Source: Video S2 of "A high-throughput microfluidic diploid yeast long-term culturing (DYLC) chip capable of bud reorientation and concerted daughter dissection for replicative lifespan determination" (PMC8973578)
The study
The authors build a PDMS-on-glass chip with an array of 1100 "leaky bowl"-shaped traps, meant to hold single diploid budding yeast (Saccharomyces cerevisiae, strain BY4743) under flowing medium so that their replicative lifespan can be measured. Each trap is two facing pillars, with a wide opening (8 µm) upstream and a narrow orifice (3 µm) downstream; neighbouring traps are staggered.

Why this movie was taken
To watch cell loading experimentally, alongside simulated flow and particle paths. It is a single transmitted-light view without fluorescent markers. The pillars are the dark-outlined shapes; one complete trap is near the bottom, with parts of others at the left and right edges. The wide opening faces up, so upstream is at the top. A budded cell is near the top in the first frame. Flow was slowed to 0.5 µL/min to record movement. The printed clock runs from 00:00s to 03:58s, probably seconds and fractions, though the format is not explained. Scale bar 10 µm.

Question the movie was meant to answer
How do yeast cells carried by the flow move through the array and behave around a trap?

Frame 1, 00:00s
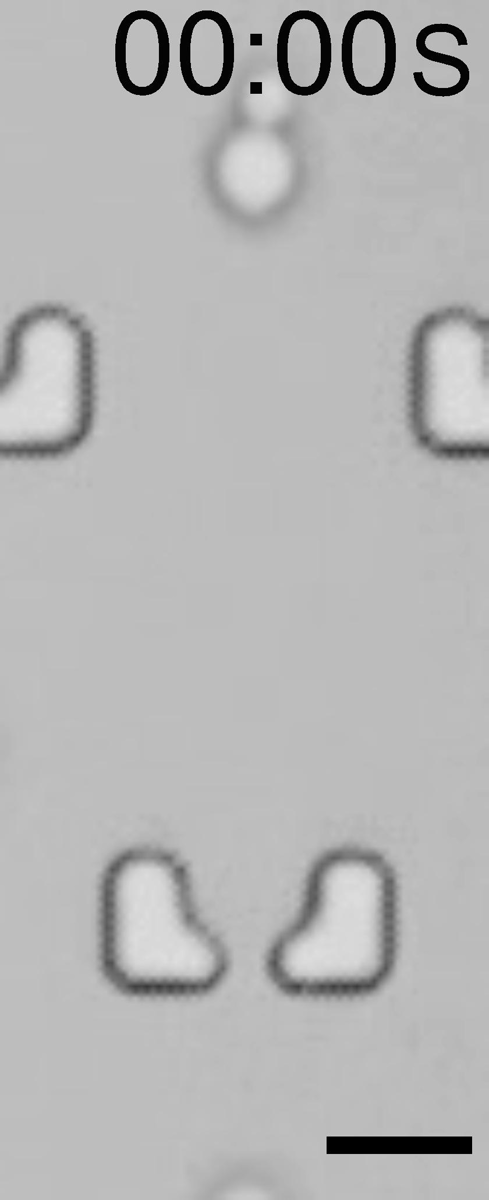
Budding yeast have no means of swimming, so a cell in this chip goes where the medium carries it. Each diploid BY4743 cell is enclosed in a stiff wall and divides asymmetrically: the mother keeps her size while a smaller bud grows from her surface, joined through a narrow neck until cytokinesis and septum breakdown release it. Counting the buds a mother makes before she dies gives her replicative lifespan, which requires holding her in place while flow feeds her and carries daughters away. The trap relies on size: a mother should enter the 8 µm mouth and lodge above the 3 µm orifice, while the medium that leaks through presses her in place. The movie tests whether a drifting cell follows the stream into the bowl or is diverted around it.

At the start the trap is empty. A mother about 5–6 µm across, too wide for the orifice unless she deforms, is suspended upstream, nearly in line with its mouth. Her smaller bud trails on the upstream side, so the pair is in mid-cycle or not yet separated, and travels as one elongated particle. Her soft outline beside the crisp pillars suggests she lies outside the focal plane or is moving. Another rounded object, probably a cell, lies just downstream of the trap; its route there is unknown.

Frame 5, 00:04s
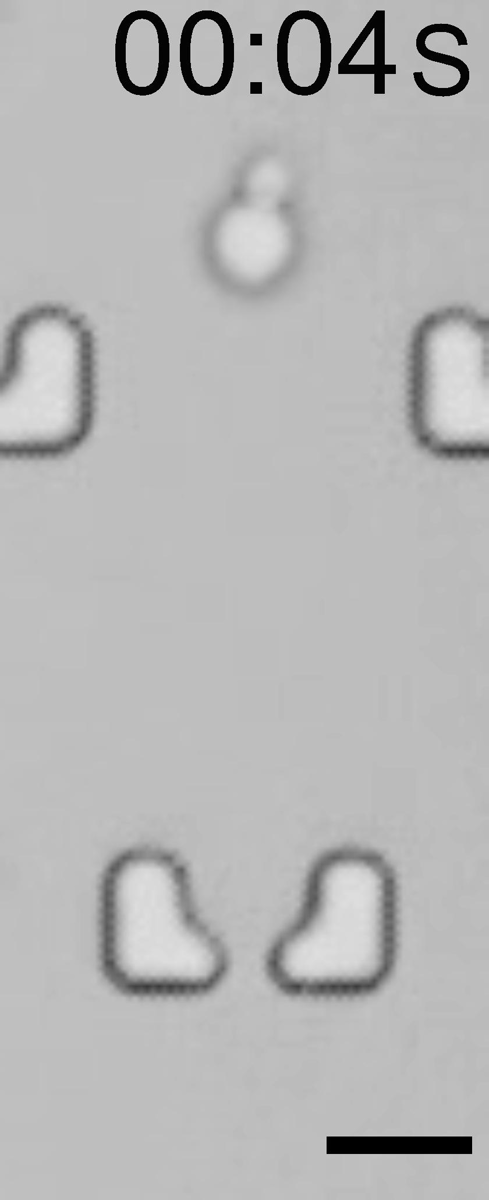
The flow carries the budded pair about 5 µm downstream, roughly one mother diameter, toward the lane between the two neighbouring traps; her front is still about 2 µm upstream of their pillars. The mother stays close to the lane's midline, in line with the empty bowl below. At this scale viscosity outweighs inertia, so she has almost no momentum of her own and should follow the local stream. The staggered layout probably helps here, because the gap in one row feeds the mouth in the next.

The bud still trails and the two cells move together, so their connection withstands the drag. The pair leans only slightly, suggesting weak shear across it near midlane. The object below the trap leaves the view in the same step, so it too was drifting and had not stuck. The advance appears as a single jump after identical images, which probably reflects image updating slower than the clock rather than a cell that paused and then broke free.

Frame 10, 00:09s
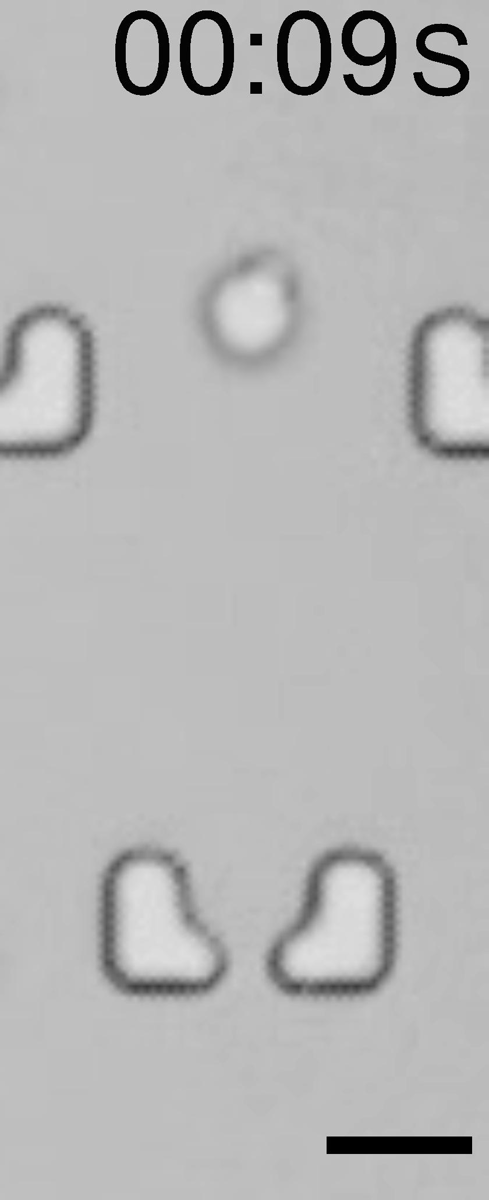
The budded pair starts to tumble as the flow carries it another 5 µm or so into the gap between the neighbouring traps. Its advance matches the previous step, so the drift is steady so far, and the mother holds the midline, still aimed at the empty bowl.

The bud, which had stood clear on the upstream side, now largely overlaps the mother, with only a dark-edged cap showing at her upstream rim. She has probably not shed it: no separate small cell appears nearby, and a stiff-walled bud cannot shrink this fast. More likely the pair has rotated so that its long axis tips toward the line of sight. Flow in a shallow channel is slowest at floor and ceiling, and that difference in speed turns an elongated particle end over end. The earlier inference of weak shear therefore holds only across the lane, not through its depth. Tumbling could change which end reaches the trap first.

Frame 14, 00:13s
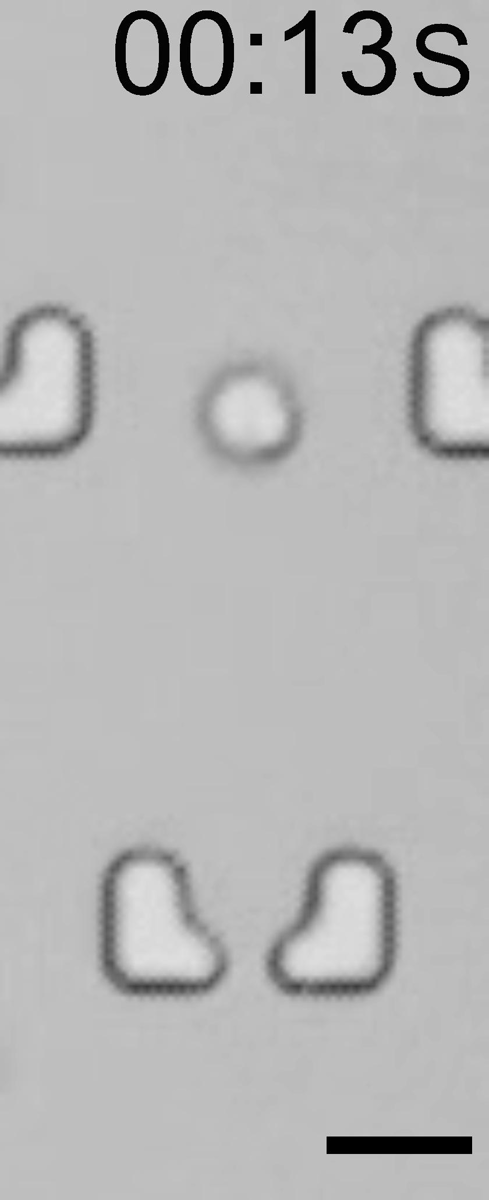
The budded pair keeps tumbling as the medium carries it about 7 µm further, between the flanking pillars. Its outline is now almost round, so mother and bud are probably stacked nearly along the line of sight. The dark-edged cap has gone from the mother's upstream rim, and a darker arc now marks her downstream flank. This is probably the bud's edge starting to emerge on the leading side, which supports end-over-end rotation. Loss of the bud cannot be fully excluded, but no detached daughter is visible.

This advance is longer than the earlier 5 µm or so, so the drift is not as steady as I suggested. Medium must speed up where pillars narrow its path, and a cell with negligible inertia speeds up with it. A shift toward the faster mid-depth flow, or uneven image timing, could also contribute. The mother remains on the midline, drawn toward neither pillar and still aimed at the empty bowl.

Meanwhile a faint rim, probably of a cell lying mostly outside the view, slides about 8 µm downstream past the level of the still-empty bowl, more than 15 µm from its axis, so at least one cell probably bypasses the trap before it fills.

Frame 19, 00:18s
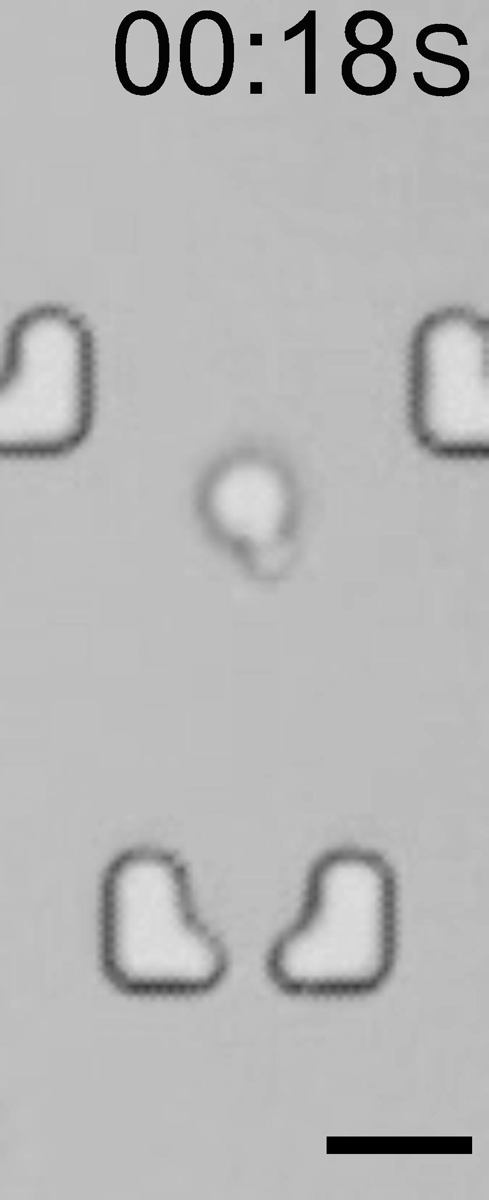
The budded pair has turned most of the way end over end: the bud now projects from the mother's downstream side, slightly off the flow axis, after starting out upstream. Its reappearance on the leading side, where the dark arc had hinted at it, makes loss of the bud very unlikely and shows that the pair was stacked along the line of sight. The bud still partly overlaps the mother, so its axis probably remains steeply tilted in depth. This rotation has taken about 23 µm of travel, fitting a rigid, joined pair rotated by a speed difference through the channel's depth. The bud's thin, faint outline against the mother's broad, blurred rim also suggests that the two still sit at different depths.

The mother advances about 6 µm and clears the flanking pillars, still on the midline. She covers slightly less than before, perhaps because medium slows as the lane widens, although rotation about a shared centre also shifts her. If this orientation lasted, the bud, roughly 3 µm wide, would meet the similarly narrow orifice first, but further tumbling could reverse it.

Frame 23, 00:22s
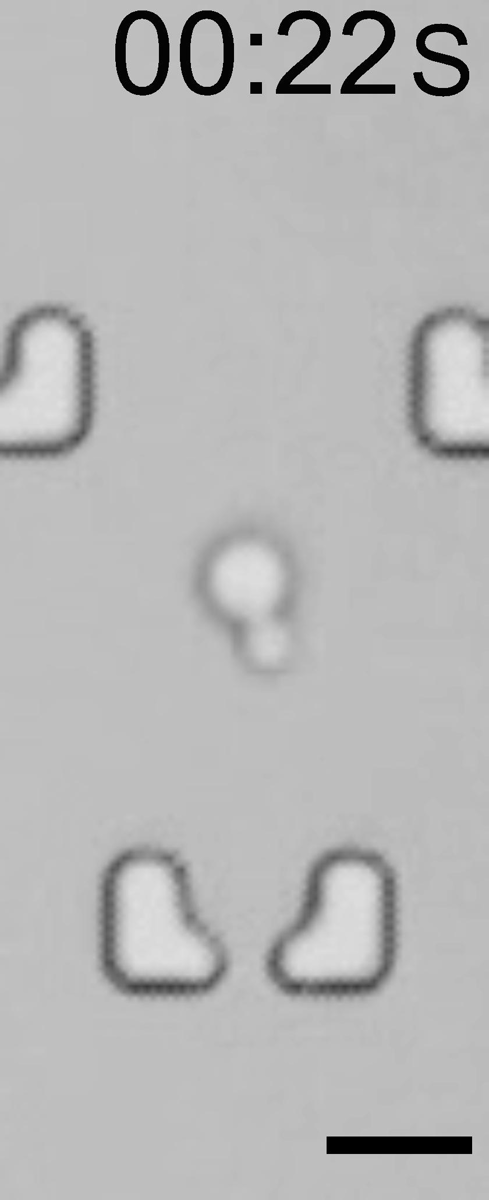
The flow carries the budded pair toward the empty bowl with the bud leading and the long axis now lying nearly flat in the image plane, which completes the half turn. The bud stands further clear of the mother, with the indented neck visible between them, and its bright centre and soft rim now resemble hers, so the two probably sit at similar depths. The bud has swung out from partial overlap; growth cannot add this much length so quickly.

An elongated particle in shear turns slowest when aligned with the flow, so the pair may hold this bud-first posture for a while.

The mother advances another 5–6 µm, still on the midline, giving no sign yet of diversion around the trap. The bud lies about 1.5 µm to one side, still inside the width of the mouth, and its tip is about 12 µm upstream of it.

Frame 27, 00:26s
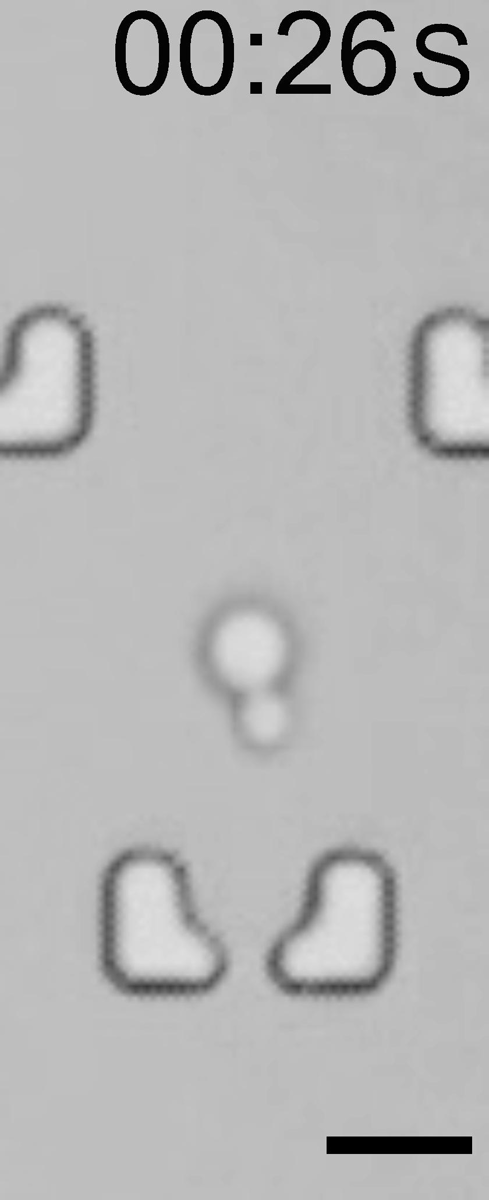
The budded pair keeps its bud-first posture as the flow carries it toward the bowl, supporting the idea that an elongated particle turns slowly once it lies along the stream. The bud stands slightly clearer of the mother, with a rounder outline and a more distinct neck, and has moved a little closer to the flow axis. That probably reflects the last part of the swing into the image plane; the change is too fast for growth, and the pair remains joined.

The mother advances about 5 µm, similar to or slightly less than the last step, and stays on the trap's midline. The bud tip is now about 7 µm upstream of the mouth. Medium approaching a partly blocked bowl should slow, and much of it should spread around the pillars, which would push an off-centre cell aside and tend to turn the pair crosswise. Neither effect is evident yet, so the pair is still on course to enter, but capture is undecided.

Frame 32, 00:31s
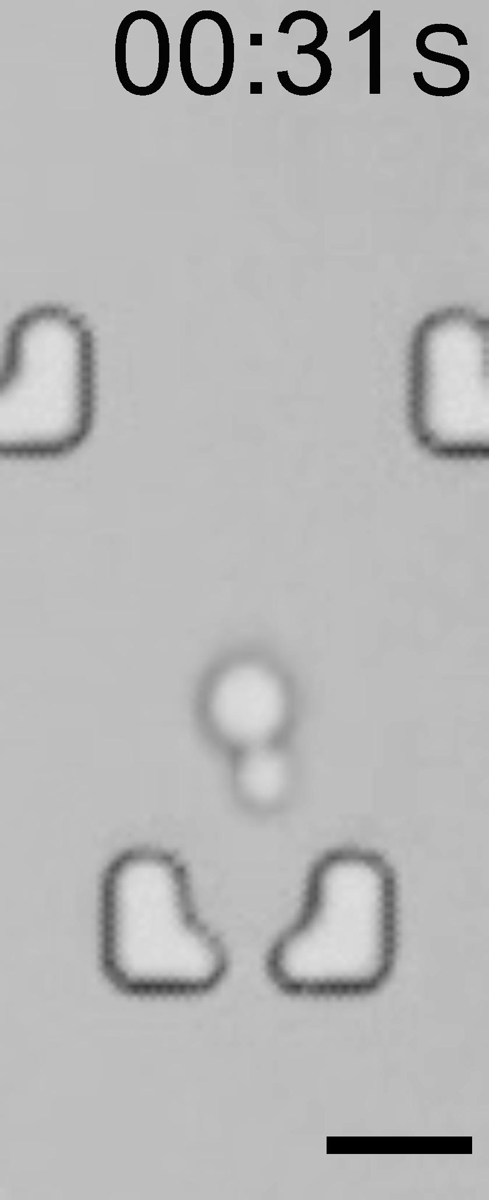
The budded pair is slowing as it nears the bowl: the mother advances just under 4 µm, against about 5 µm in the last step and 5–6 µm before that. This is the approach slowdown anticipated earlier. The narrow orifice probably lets only a small share of the medium through, so the stream ahead of the trap loses speed while the rest spreads around the pillars. Drift toward the slower floor or ceiling could also contribute, although the cells' focus has not changed clearly.

The mother nevertheless stays on the trap's midline, which suggests that she rides the central streamlines feeding the orifice rather than those diverging around the pillars. The bud still leads, about 1 µm off-axis and joined at the neck. Flow spreading sideways would tend to turn the pair crosswise, but no such turn is visible. The bud tip is now about 3 µm upstream of the mouth, so entry looks likely, though lodging remains untested.

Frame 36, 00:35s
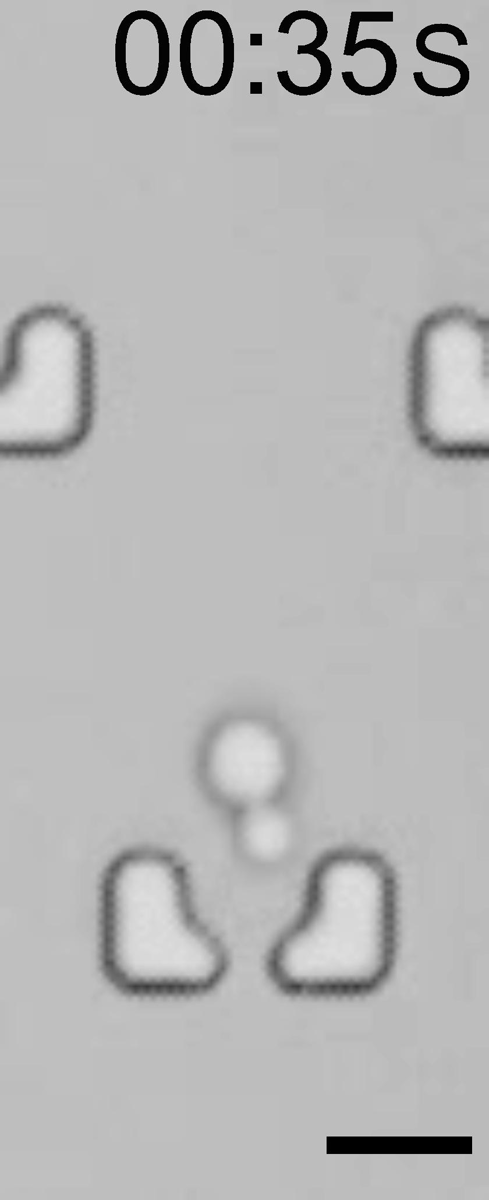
The flow brings the budded pair to the bowl's entrance: the bud's leading tip crosses the mouth by about 1 µm, while the mother's front is still about 3 µm upstream. She advances about 4 µm, much as in the last step, so the slower approach persists but has not clearly deepened. Medium must therefore still be leaking through the open orifice, since sealed, stagnant fluid would not carry the pair inward.

The mother stays on the trap's midline. The bud sits slightly further toward one pillar, tilting the pair by perhaps a few degrees more. This could be the first sign of the crosswise turning expected where the stream spreads, but it is close to the measurement limit, and the bud clears the pillar by more than 1 µm. The bud and neck look slightly crisper, probably from a small change in depth. With the bud leading, it will probably reach the orifice or the sloping wall before the mother can seat.

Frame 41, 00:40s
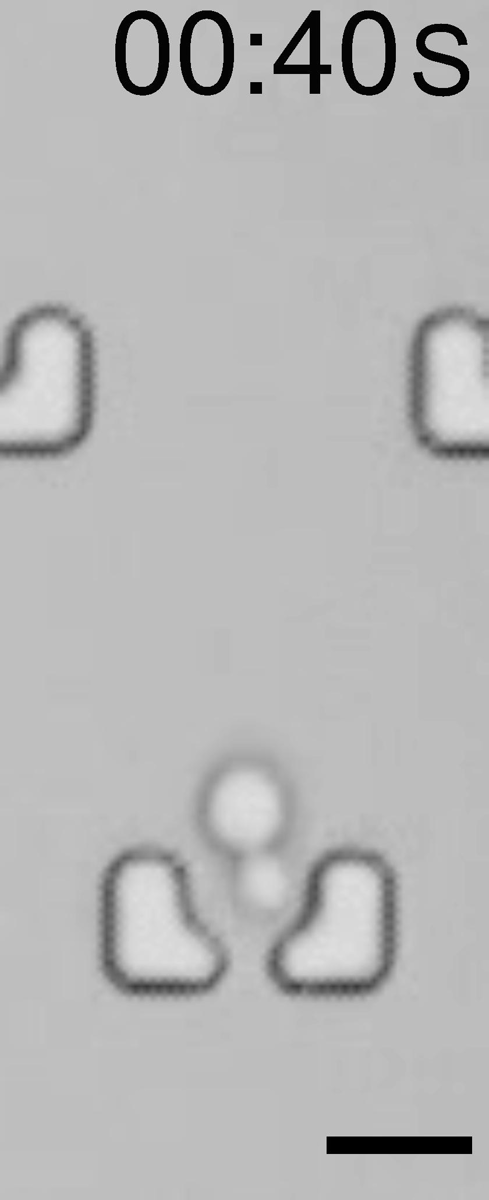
The flow draws the bud fully into the bowl, and the mother's front reaches the mouth, so the pair has begun to enter rather than being swept around the pillars. She advances only about 3 µm, against about 4 µm in each of the last two steps, so the slowing now deepens. Besides the weak leak through the orifice, the pair probably now slows itself: nearby walls add viscous drag, and two cells filling much of the mouth resist the medium flowing through.

The bud remains joined and has not moved further toward the pillar; if anything, it lies slightly closer to the axis. This weakens my suggestion that crosswise turning had begun, and fits converging flow keeping the pair aligned. The bud's outline has softened while the mother's has changed less, so the bud may be tipping slightly out of focus. It still clears the nearest wall by roughly 1 µm, with no visible contact, so the pair has entered but is not yet lodged.

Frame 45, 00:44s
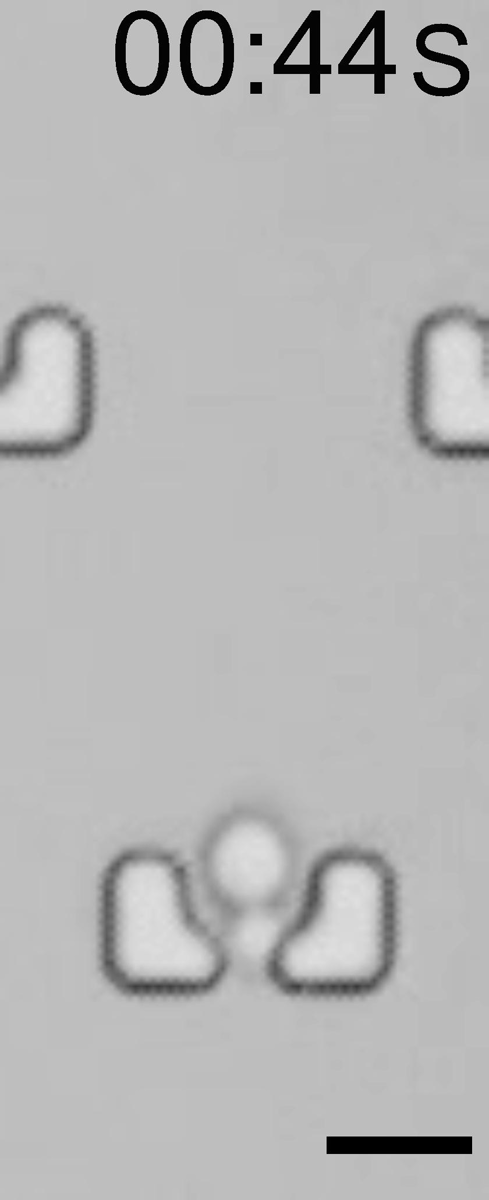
The converging flow guides the bud into the throat of the trap and draws just over half of the mother inside the mouth. She advances about 3.5 µm, slightly more than in the last step, so the deepening slowdown I reported does not continue, and added drag from walls and cells is not yet dominating. The leaking medium probably speeds up where the bowl narrows, offsetting that drag.

The bud swings toward the trap's axis, roughly halving its sideways offset, while the mother stays centred. Streamlines funnelling into the orifice would turn a rigid, joined pair this way; a light push from the nearest sloping wall could also help, since the bud now lies close to it. The bud's front is at the orifice, which is about as wide as the bud itself. It could therefore slip in while still tethered, leaving the larger mother to stop against the walls. She still has a narrow gap on each side, so lodging is not established.

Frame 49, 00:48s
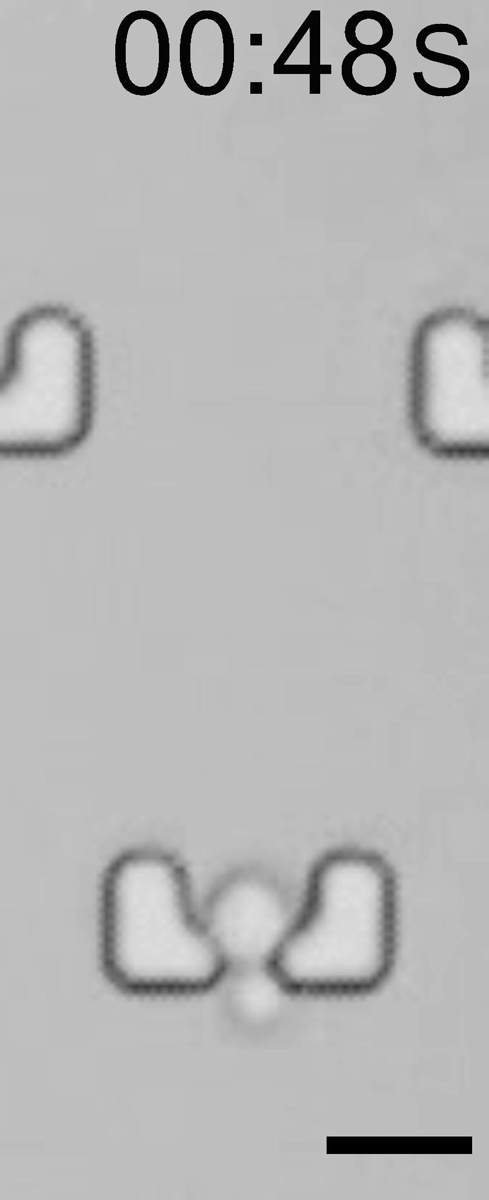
The flow pushes the bud through the orifice and drives the mother down into the narrowing part of the bowl, where she now appears to meet the sloping walls on both sides. She advances about 4.5 µm, more than the 3.5 µm of the last step, so she speeds up at the throat, as expected where the leaking medium converges.

The bud passes because it is about as wide as the orifice, and it now projects beyond the trap's downstream edge. The spacing between mother and bud is almost unchanged and the neck region sits in the opening, so the pair probably remains joined. The mother keeps a rounded outline nearly twice as wide as the gap, with no sign of squeezing through; her stiff wall probably resists it.

By partly plugging the leak, she should build up a pressure difference that presses her into the seat. A daughter pointing this way could be carried off downstream once she separates. The mother looks lodged, but only staying put under continued flow would confirm it.

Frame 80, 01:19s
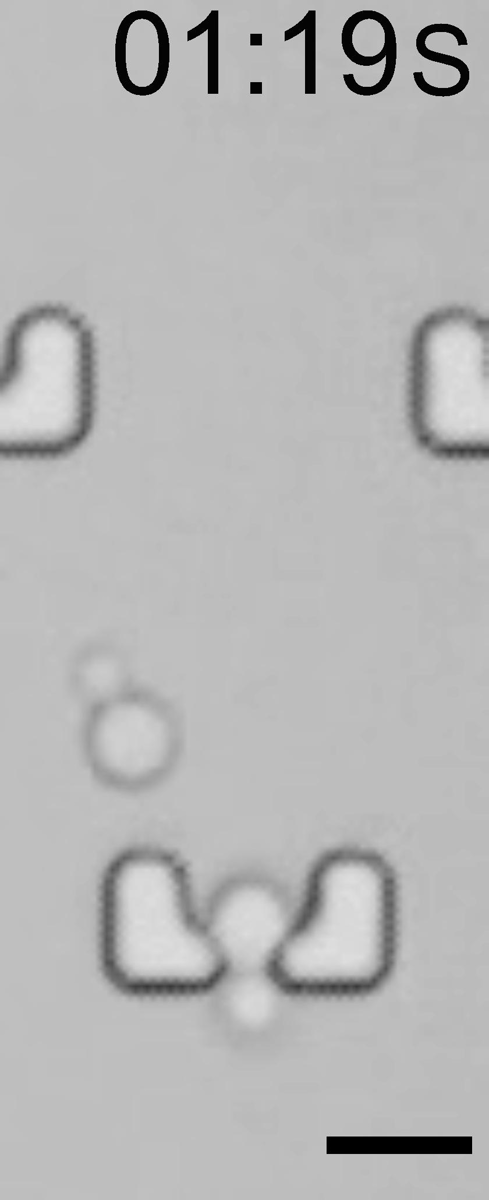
The lodged mother now passes the test I set. She stays in her seat for the whole interval under continuing flow, shifting downstream by at most a few tenths of a micrometre, while her bud, still through the orifice, swings about half a micrometre onto the trap's axis. The pressure difference across the plugged opening probably holds her, and the converging medium aligns the bud.

A second budded mother, about 6 µm across, arrives off the midline. She shifts inward between the flanking pillars, then turns outward below them and now heads toward one pillar, about 8 µm from the trap's axis. Diversion around the occupied bowl fits a reduced leak, but her off-centre path could have missed an empty trap too.

Her bud swings from the leading side to trailing, the direction expected if medium runs faster toward midlane than beside the nearer pillar. Her advance rises from about 9 to nearly 14 µm per step between the pillars, then falls to 10 and about 7 µm as she nears the occupied trap. The first pair showed the same rise and approach slowdown, so the pillars probably shape it whether or not the bowl is filled. She outpaces the first pair throughout, perhaps because she rides nearer mid-depth or because the flow itself has risen.

